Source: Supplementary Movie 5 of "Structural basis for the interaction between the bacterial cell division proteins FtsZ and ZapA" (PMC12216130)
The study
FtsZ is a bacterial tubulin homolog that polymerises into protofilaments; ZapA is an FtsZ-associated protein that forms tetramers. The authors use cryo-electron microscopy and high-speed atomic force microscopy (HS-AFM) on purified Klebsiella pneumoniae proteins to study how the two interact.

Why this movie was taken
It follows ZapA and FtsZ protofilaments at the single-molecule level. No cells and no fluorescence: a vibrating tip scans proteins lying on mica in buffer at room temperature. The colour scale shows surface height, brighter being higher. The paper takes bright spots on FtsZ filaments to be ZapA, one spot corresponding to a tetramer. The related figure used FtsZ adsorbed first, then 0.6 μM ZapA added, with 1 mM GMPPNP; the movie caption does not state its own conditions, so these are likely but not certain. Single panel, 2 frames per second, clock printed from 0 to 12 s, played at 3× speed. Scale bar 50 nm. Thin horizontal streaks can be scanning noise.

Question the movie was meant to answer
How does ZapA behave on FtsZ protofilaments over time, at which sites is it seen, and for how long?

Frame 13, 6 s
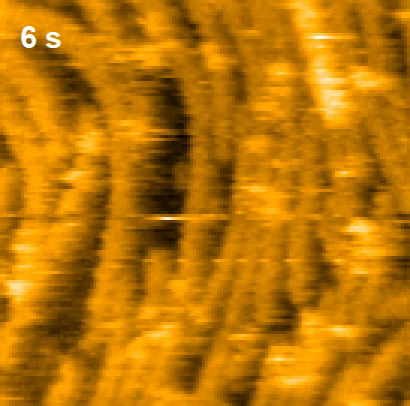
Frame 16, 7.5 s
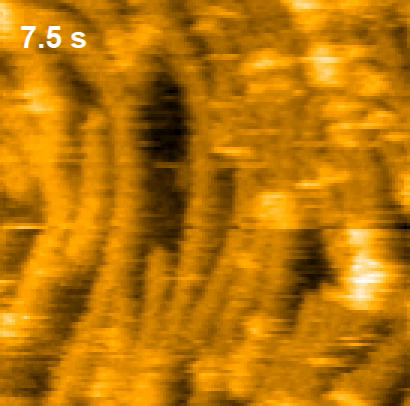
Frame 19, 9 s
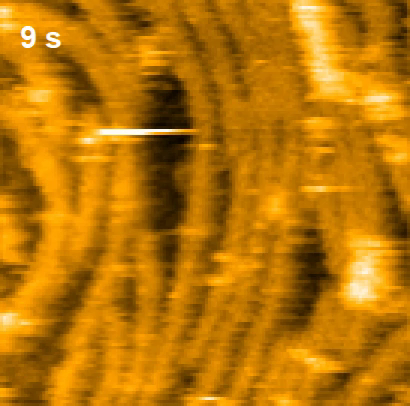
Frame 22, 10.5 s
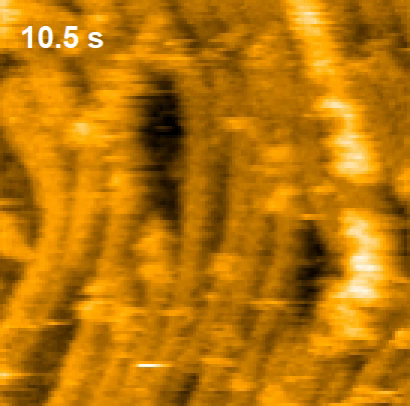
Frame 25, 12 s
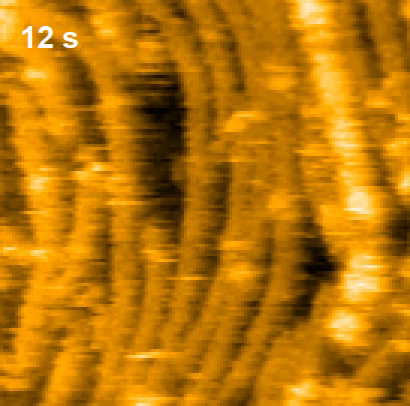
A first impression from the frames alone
The lower ZapA row stops at a nearly fixed boundary, and a separate tail site beyond it is reoccupied at almost the same place. Seen: from about 7.5 to 11.5 s the main row's lower limit stays within a few nanometres by eye, while its upper end moves freely. The 0 s row of three ended close to the same level. Just beyond, offset toward the central filaments, a discrete spot appears at 8 s, is present at 9.5-10.5 s and returns at 12 s at nearly the same point. 7 s shows a similar spot slightly lower. This qualifies the summary's statement that spots are not at strictly fixed positions. Inference: the boundary may be a filament end, a crossing or a bend, with the tail site on the next, differently oriented filament. ZapA could be reporting a structural discontinuity in FtsZ.

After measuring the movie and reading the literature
Late ZapA row keeps one steady lower edge
On one track in one movie, a group of ZapA molecules kept a lower edge steady to about 1–2 nm through the last 11 frames while a spot just beyond came and went at nearly one place, but this began only when nearby FtsZ filaments shifted, and a filament junction as the cause was not tested.

What this cannot show comes first. There is one row on one track in one movie; the FtsZ junction was never imaged bare; no random-binding simulation was run; and early frames could not be reliably drift-corrected. The cause is therefore untested.

What is seen is clear. In 11 of 11 frames from 15 to 25 the lower edge of the lower ZapA row stays near 303 px, scatter 1.3 nm, while its upper end scatters by 10 nm. Corrected with the adjacent FtsZ notch, the values are 2.3 and 10.4 nm. A tail spot is on in 6 of 11 of these frames, in four visits, and in 4 of the 6 its centre repeats within about 2 nm; in frames 15 and 22 it does not. It lies below the row, across the horizontal fast axis, and is absent in five frames with the same row, so it is not trailing feedback.

Several measurements narrow this. Spots occupied the same column 7-15 nm further down in frames 6-9, and no row reached the level in frames 10-14, so there is no standing boundary. The upper edge of a 26-nm core is also steady in three frames. Peaks inside the row wander by about 3 nm. The gap to the tail is partly filled in some frames, and two other places in the field are also repeatedly bright. A regular spot lattice failed its null.

Both features begin together with a change in the FtsZ. Between 6.5 and 7.5 s the filament beside the track shifts by about 4-5 nm and a dark gap opens; the core signal goes from 102 +/- 60 to 279 +/- 22 and the tail from 0 of 14 to 6 of 11 frames. It is one step: within each half there is no correlation, so order and cause remain open.

My reading, about 50%, is the paper's cooperativity acting on locally altered filaments, ending at a bend or meeting with the oblique sheet. That structure is inferred; no-tail frames do not resolve it. Plain long dwell without any boundary, about 35%, fits the paper's 3.8 s for ZapA with neighbours.

The paper reports cooperativity and dwell times, but in the passages read neither the steady end nor the FtsZ shift, and Fig. 5h stops earlier. Nought of five other movies repeats it, only one being comparable and too coarse. Higher ZapA affinity for straight, parallel FtsZ was already proposed (PMC6917738) and one-sided cluster growth is known for cofilin (PMC4337605). What remains new is a single well-measured example.

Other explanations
1) Cooperativity with long dwell, no structural boundary: about 35%. For: 3.8 s adjacent dwell; core's upper edge is also steady in 3 frames; one event. Against: at (362,323), straight below the row, signal is on in 0 of 11 late frames while signal is added above repeatedly; the tail site is revisited 4 times. Not separable by a test available here.
2) A permanent end, crossing or defect, as first written: about 7%. For: frames 1-2 ended at 298-304 px. Against: frames 6-9 reach 318-335 px on the same column; frames 10-14 do not reach the level.
3) Feedback or line-levelling artefact: about 4%. For: dark pits beside tall rows can be exaggerated. Against: fast axis is horizontal and the tail lies below; it is absent in 5 of 11 frames with the same row; equally bright rows in frames 1-2 have no such pit.
4) Drift: about 1%. It cannot steady one end and scatter the other; corrected SD 2.3 against 10.4 nm.
5) Core is an aggregate or stacked filament: about 3%. For: 15-18 nm wide against 12-15 nm for early spots. Against: peak brightness overlaps with early spots.

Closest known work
Nearest: PMC12216130 (source, opened): same movie and the cooperativity and dwell times that explain most of this; left as new is only one example of a row with one steady end and a revisited site, starting with a local FtsZ shift.
PMC6917738 (opened, passages): TIRF; ZapA binds transiently and cooperatively, straight parallel filaments proposed to raise its affinity; no nanometre positions.
PMC12754632 (opened, passages): model of ZapA straightening and crosslinking FtsZ; no row-end dynamics in the passages read.
PMC4337605 (opened, passages): HS-AFM of cofilin clusters growing towards one end of actin; similar one-sided cluster, different proteins and polarity-based.
PMC7914567 (abstract only, not opened): HS-AFM of S. aureus FtsZ, no ZapA.

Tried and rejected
Whole-frame drift correction: landmarks disagreed and several matches hit the search limit, so only the notch in frames 14-25 was used. Fixed spot lattice: best period 20 px (9.6 nm), strength 0.36, below the 95% null of 0.40; came out against, not claimed. Core-pit correlation within each half: none. Upper row's lower end scatters by 27.6 nm, but the rows merge in frame 24, so it is weak as a control. Movie 4 kymograph: too coarse, hand-drawn path. Not run: simulated random-binding null, bare-junction imaging (impossible here).

